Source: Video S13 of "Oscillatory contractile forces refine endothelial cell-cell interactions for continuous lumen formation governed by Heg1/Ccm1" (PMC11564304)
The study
The authors film living, anaesthetised zebrafish embryos while neighbouring vessel sprouts join to form the dorsal longitudinal anastomotic vessel (DLAV). They test what the cerebral cavernous malformation-related genes heg1 and krit1 (ccm1) do at the contacts between endothelial cells.

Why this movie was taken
It follows junctions and apical domains over time in a krit1 mutant, imaged from 33 hours post-fertilization. Earlier work shows these mutants do not establish blood flow. Green is Cdh5-Venus (VE-cadherin), which marks endothelial cell-cell junctions; red is Rasip1-Scarlet-I, a reporter of Rasip1, which in wild-type embryos lies mostly in the apical domains enclosed by junctional rings. Single panel, confocal. The printed clock runs from 00:00 to 120:50, read as minutes:seconds (about 50 s per frame over 146 frames). No scale bar is visible in the first and last frames.

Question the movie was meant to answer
How do the shape and arrangement of the junctions, and the distribution of the Rasip1 signal, behave over time in a krit1 mutant?

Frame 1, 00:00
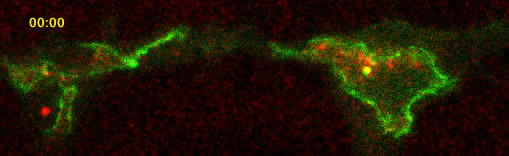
Endothelial cells from neighbouring intersegmental sprouts are building the DLAV along the back of the embryo. In wild-type embryos, sprouts that touch deposit VE-cadherin at the contact, and the spot opens into a ring. The membrane inside becomes apical and recruits Rasip1, a Rap1 effector that helps clear junctional proteins from the new apical surface and restrains actomyosin contraction there (PMC11550478). Rings then elongate and merge as cells rearrange, giving continuous junctions along a shared lumen. Krit1 binds Heg1 and Rap1 and is linked to VE-cadherin junctions, so its loss tests whether junctions keep their shape and Rasip1 its place.

At 33 hpf the mutant cells are already physically connected. Diffuse VE-cadherin-reporter signal, as bright as in the sprout trunk, runs unbroken between the two sprouts, so a cell body, probably a tip cell's, spans the segment. What is still separate is the junctions at its two ends. VE-cadherin outlines one wide, angular ring at the top of one sprout; the neighbour has a narrow stalk ring and a straight junction ending in a dense node. Rasip1 lies inside rings, including small pockets behind the node and beyond the stalk, so apical recruitment has begun without krit1. In the large ring it is uneven, clumped along the dorsal side with one clump overlapping a bright VE-cadherin spot, perhaps a junctional remnant or an internalised vesicle. One frame cannot show whether this patchiness is failing or merely unfinished.

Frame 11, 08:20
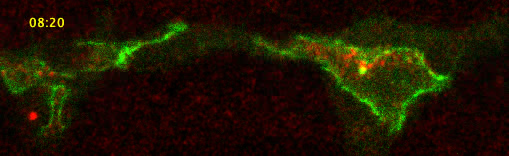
The mutant junctions are being remodelled within minutes, but this has not yet produced an orderly apical compartment. In the large ring, the lower end, where two VE-cadherin borders enclosed a small blunt pocket, draws together into a single pointed junction by about 6 min. The borders have probably zipped together or been pulled in by junctional actomyosin, though a tilt out of the focal plane could look similar. The opposite arm slides over the bridging cell toward the neighbour's junction, shortening the junction-free stretch by about a fifth in eight minutes, so the cells can still extend contacts along the DLAV path.

Rasip1 stays in shifting clumps along the dorsal side of the ring and does not spread evenly across its interior. The bright spot shared with VE-cadherin persists, with Rasip1 sitting slightly dorsal to VE-cadherin, so the two proteins do not fully coincide there. The dorsal border dips to meet it, which would fit a junction-attached cluster as well as a vesicle lying nearby. In the other sprout, the node broadens and its straight junction lengthens slightly without opening into a ring.

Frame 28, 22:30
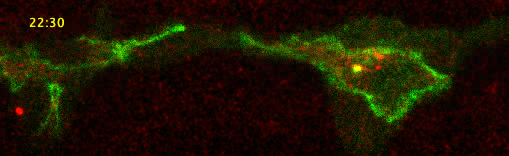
The large ring is shortening at its ventral end. Its junctional tip stays drawn out as a short tail until about 15 min, then retracts dorsally, and the borders above it become kinked and blunt. That sequence suggests uneven junctional tension or loss of an anchoring contact, probably actomyosin-driven, although actin is not labelled. In the neighbouring sprout's stalk, the two parallel VE-cadherin borders draw close together and splay at the base, while Rasip1 remains between them, so this narrow ring is thinning rather than gone, unless the vessel has rotated.

The cells still extend contacts: between about 13 and 21 min the large ring's arm advances and its tip brightens, taking another fifth off the junction-free stretch that separates it from the neighbour's junction.

Rasip1 condenses from a dorsal band into fewer puncta and a faint haze at one end, leaving most of the ring's interior weakly labelled. The spot shared with VE-cadherin persists while the dorsal border straightens away from it, which weakens the case for a junction-attached cluster; an internalised vesicle or detached remnant is again plausible.

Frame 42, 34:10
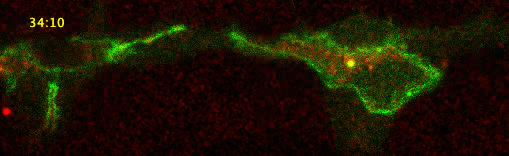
The large ring's ventral end is relaxing into a smoother outline but not expanding. Its point blunts by about 28 min into a short, flat VE-cadherin edge that then holds, while the wavy border beside it straightens. The pull that kept the tail drawn out has probably gone, and the ring remains shorter than before.

The ring's arm gains more ground along the bridging cell, beyond the slight drift of the whole vessel. The neighbour's junction tip holds its place while the sprout behind it drifts away, so the straight junction is lengthening. The junction-free stretch therefore shortens from both sides: contact growth continues without krit1.

Rasip1 still fails to fill the enclosed membrane evenly. Its dorsal puncta change within minutes, one clump brightening around 28–30 min and then fading, leaving haze concentrated toward the arm. The spot shared with VE-cadherin is stable, unlike these puncta.

In the neighbouring stalk, two close VE-cadherin borders remain distinguishable with faint Rasip1 between them, so the narrow ring persists. By 34 min a patch of Rasip1 also lies on the neighbour's straight junction.

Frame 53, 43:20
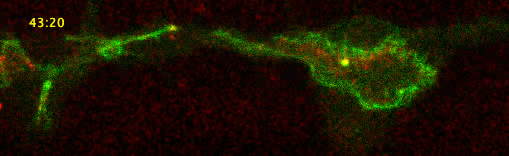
The mutant endothelial cells keep bringing their separate junctions toward each other while the rings stay irregular. The large ring's arm advances along the bridging cell beyond vessel drift, and its VE-cadherin front becomes broader and more diffuse. A broad VE-cadherin front is also seen where endothelial cells push junctions forward as junction-based lamellipodia (PMC6119192), so that may be happening here. By now the junction-free stretch is under half its starting length.

Rasip1 concentrates at the neighbour's junction tip from about 40 min and overlaps VE-cadherin there through 43:20, with a faint punctum beside it. In wild-type vessels Rasip1 is recruited to first contacts and, later, to contracting junctions (PMC11550478), so either could apply. The node behind the tip now looks like a small loop, possibly a ring starting to open.

The large ring's ventral edge moves slightly dorsally again and rounds out, while its dorsal and far borders become more jagged, so tension along the junction is probably uneven. Rasip1 inside it remains dorsal and patchy. In the stalk, the two borders draw nearly together with Rasip1 puncta along them, consistent with a narrowing apical space or slight vessel rotation.

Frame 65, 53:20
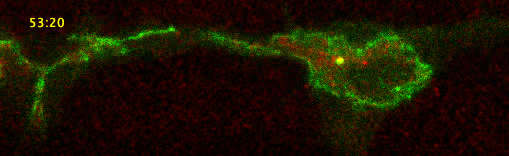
The neighbouring sprout's cells are linking their separate junctions into a connected network. At the top of the stalk, where a small gap had separated the stalk ring from the junction above it, diffuse VE-cadherin fills in from about 44 min and sharpens into a continuous three-way junction, joining the stalk to the border on its far side and to the DLAV branch. Cells are probably aligning and tightening contacts here, so junctional connection can proceed without krit1. The branch's compact node spreads into elongated strands rather than opening, so it was probably not a ring starting to expand. The stalk's borders separate again below, with Rasip1 between them.

The neighbour's facing junction tip reaches forward until about 48–50 min, then draws back, while the large ring's arm keeps moving. The stretch of bridging cell without a junction shrinks a little more, to under 40% of its starting length. The Rasip1 at the facing tip fades by about 46 min, so that enrichment lasted only about five minutes.

The large ring rounds ventrally but notches deeper dorsally, near the persistent double-labelled spot, suggesting local tension. Rasip1 stays concentrated in the neck and nearby puncta, leaving most of the ring weakly labelled.

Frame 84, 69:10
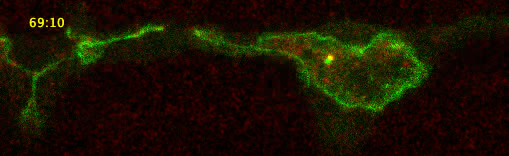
The mutant cells are tightening the junctions they already have rather than merging the two junction systems or expanding an apical compartment. In the large ring, ragged VE-cadherin borders sharpen into thinner, more continuous lines by 64–69 min, especially along the neck and ventral side, probably as loose junctional clusters align. The dorsal notch stays deep, the far corner juts out around 58–62 min and draws back, and the ventral edge becomes pointed again, so tension apparently remains uneven.

In the neighbouring sprout, the strands at the branch node gather into a compact loop, reopening the possibility of a small ring. The upper stalk borders close into one line, splaying only at the base, while the three-way junction above them holds. Both facing junction tips shift the same way, the neighbour's drawing back as the arm advances, so the junction-free stretch barely changes.

Rasip1 remains patchy: a punctum beneath the notch is lost after about 64 min, while neck haze persists. Late in this interval the double-labelled spot's two signals pull apart again, Rasip1 lying dorsal as it did in the first minutes. The repeat suggests two adjoining compartments, although movement between channel scans could contribute.

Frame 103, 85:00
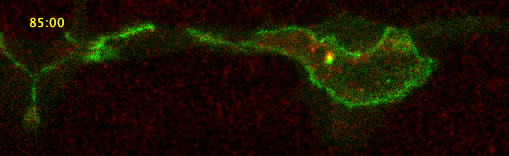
The mutant cells keep reshaping their junctions without stabilising a new ring. In the neighbouring sprout, the small loop at the branch node stays compact until about 80 min, then within five minutes shears into two short, offset VE-cadherin strands. It was therefore probably a transient junctional cluster or unstable ring, although rotation could contribute. The straight junction ahead of it shortens as its tip draws back about as fast as the large ring's arm comes forward, so the junction-free stretch between them keeps its length. The stalk's splayed base also closes into a compact end holding some Rasip1.

In the large ring, the ventral point rounds off by about 74 min, while the dorsal notch broadens into a deep concavity. Faint VE-cadherin-reporter signal persists dorsal to it, so the junction is probably bowing across the vessel surface, rather than the whole vessel denting. Rasip1 becomes more even in the neck. In the main ring it gathers beneath the notch and in the dorsal bulge near the far corner, and is sparse ventrally. In the double-labelled spot Rasip1 stays offset from VE-cadherin, again suggesting adjoining compartments.

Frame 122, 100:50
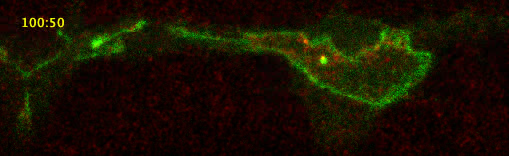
The neighbouring sprout loses its three-way junction. The stalk's VE-cadherin line thins just below the vertex from about 96 min and is broken there by 100:50, while the two DLAV borders above stay sharp and continuous. The stalk contact has probably detached, since a loss of focus should have dimmed the whole stalk rather than one short stretch. Other work found stalk cells detaching at such tricellular contacts in rasip1 mutants, and gaps between junctions when ccm1 was knocked down (PMC8380458).

In the large ring, the rounded ventral border straightens from about 95 min into a V whose point lies toward the far side, while the neck narrows and the dorsal concavity persists. This suggests tension redistributed along the junction rather than outward inflation, though rotation could contribute. At the branch node, VE-cadherin strands repeatedly border a small pocket and then bunch, the upper one into a dense cluster, without holding a clear ring. The kink in the forward junction, deepest near 93 min, straightens again.

The large ring's arm advances beyond vessel drift, mostly after 96 min, and shortens the junction-free stretch slightly. Rasip1 stays in the neck, along the slope of the dorsal notch and in the bulge beyond it. It also remains in the double-labelled spot, slightly offset from VE-cadherin.

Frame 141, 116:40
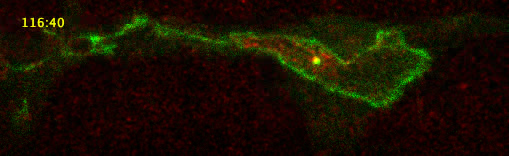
The two junction systems come close to meeting along the bridging cell. The junction-free stretch changes little until about 109 min, then shrinks to about a tenth of its starting length by 116:40 as the large ring's arm advances and the neighbour's tip re-extends and brightens. Faint VE-cadherin lies between the tips, but no shared junction is clear. The mutant cells can therefore still bring junctions together, although slowly.

The large ring's neck and near end are drawn toward the neighbour while its far corner barely moves. Its ventral border straightens and the near side of the dorsal notch smooths into a slope, as expected if the advancing arm pulls the junction taut. The notch remains, so the ring is stretching rather than inflating. Rasip1 gathers in the neck and around the double-labelled spot; the far half is dimmer, though still above the sprout trunk.

In the neighbour, the detached stalk junction withdraws ventrally and fades to a short fragment holding faint Rasip1, and the borders left above it smooth into a single curve, as expected if the vertex has lost the stalk's pull. The node's strands gather into a branched cluster, and by about 113 min they border a small pocket behind it with faint Rasip1.

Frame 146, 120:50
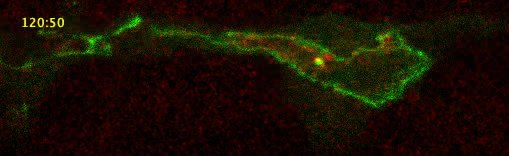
The two junction systems do not merge before the movie ends. The neighbour's VE-cadherin tip becomes a short, dense rod but draws back slightly after about 118 min, while the large ring's faint arm holds its position, so the narrow break between them widens a little. A thin contact could lie below detection or out of focus. The cell body beneath stays continuous, so it is the junctions, not the sprouts, that remain separate.

At the neighbour's branch node, VE-cadherin strands still border the small pocket with faint Rasip1. It may be a nascent apical patch, but similar loops here have come apart before. The stalk fragment stays apart from the borders above it.

The large ring keeps its outline, with a sharper ventral corner and a shallower dorsal notch. Rasip1 puncta come and go within a minute or two along the neck, and signal brightens again in the dorsal bulge near the far corner, while most of the main ring remains weakly labelled.

Over two hours, krit1-mutant cells built and remodelled junctions and brought them close together, but the large ring stayed irregular, the two systems unmerged and Rasip1 uneven, and one three-way junction formed and was lost. A wild-type comparison is needed to attribute this to krit1 loss.

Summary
In the forming DLAV, endothelial cells extend contacts, build VE-cadherin junctions and, in wild type, enclose Rasip1-bearing apical membrane in rings that lengthen and merge. Here a cell body already bridges the two krit1-mutant sprouts at 00:00; their junctions lie apart at its ends: one large ring, and in the neighbour a stalk ring and a straight junction with a node. The large ring's ventral end draws to a tail, retracts by about 22 min and blunts by 34:10. Its dorsal border notches (53:20), broadens into a concavity (85:00) and partly smooths as the arm advances (116:40). The ring becomes about a fifth shorter dorsoventrally and longer along the vessel, rather than visibly inflating, probably under uneven junctional tension. In the neighbour, the stalk joins a three-way junction by 53:20 but detaches at about 100 min and withdraws (116:40), while loops at the branch node form and come apart (69:10–100:50). Rasip1 clumps become transient puncta plus haze. The junction-free stretch halves in the first 40 min, holds from about 50 to 96 min and nearly closes at 109–117 min, then reopens slightly; no continuous junction is visible at 120:50.

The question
Partly answered. Junctions in this krit1 mutant are present and motile but irregular: the large ring repeatedly kinks, notches and straightens (22:30, 53:20, 100:50), node loops do not stabilise, a three-way junction is lost, and the two systems never visibly merge. Rasip1 lies mainly inside the rings, so it reaches the apical side without krit1, but unevenly: the neck carries about one and a half to two times the signal of the far half. The ventral VE-cadherin border carries about as little Rasip1 as the dim far half of the ring; junctional enrichment is local, as at the neighbour's tip (40–45 min). This agrees with other work in which apical Rasip1 recruitment is largely independent of Krit1 but junctional Rasip1 is reduced (PMC11550478, PMC8380458). The movie alone cannot show that krit1 loss causes these features, or that Rasip1 is below wild-type levels, without matched siblings, several embryos and quantification. Both reporters dim over two hours, probably by bleaching. Lumen opening and flow are not visible here.

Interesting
One compact spot carries VE-cadherin and Rasip1 for two hours, while nearby puncta last minutes. Rasip1 sits slightly dorsal to VE-cadherin in the first minutes and again from about 67 to 105 min. It could be an uncleared junctional remnant or adjoining endosomal compartments. I am confident it persists, unsure of its identity. Endosomal markers, ZO-1 labelling and photobleaching would help; reporter-negative siblings would exclude autofluorescence.

The stalk's loss of its three-way junction resembles the detachment at tricellular junctions reported in rasip1 mutants (PMC8380458). Poor junctional Rasip1 could weaken such vertices. Confidence is high that the VE-cadherin line breaks, low for the cause. Counting vertex lifetimes in mutants and siblings, with a cell-membrane marker, would test it.

The late arm advance coincides with straightening of the ventral border and dorsal notch, suggesting that protrusive pull is transmitted along the junction. Confidence is low to moderate, because rotation could contribute. Laser-cutting the arm and measuring recoil, with actin or myosin imaging in mutants and siblings, would test it.

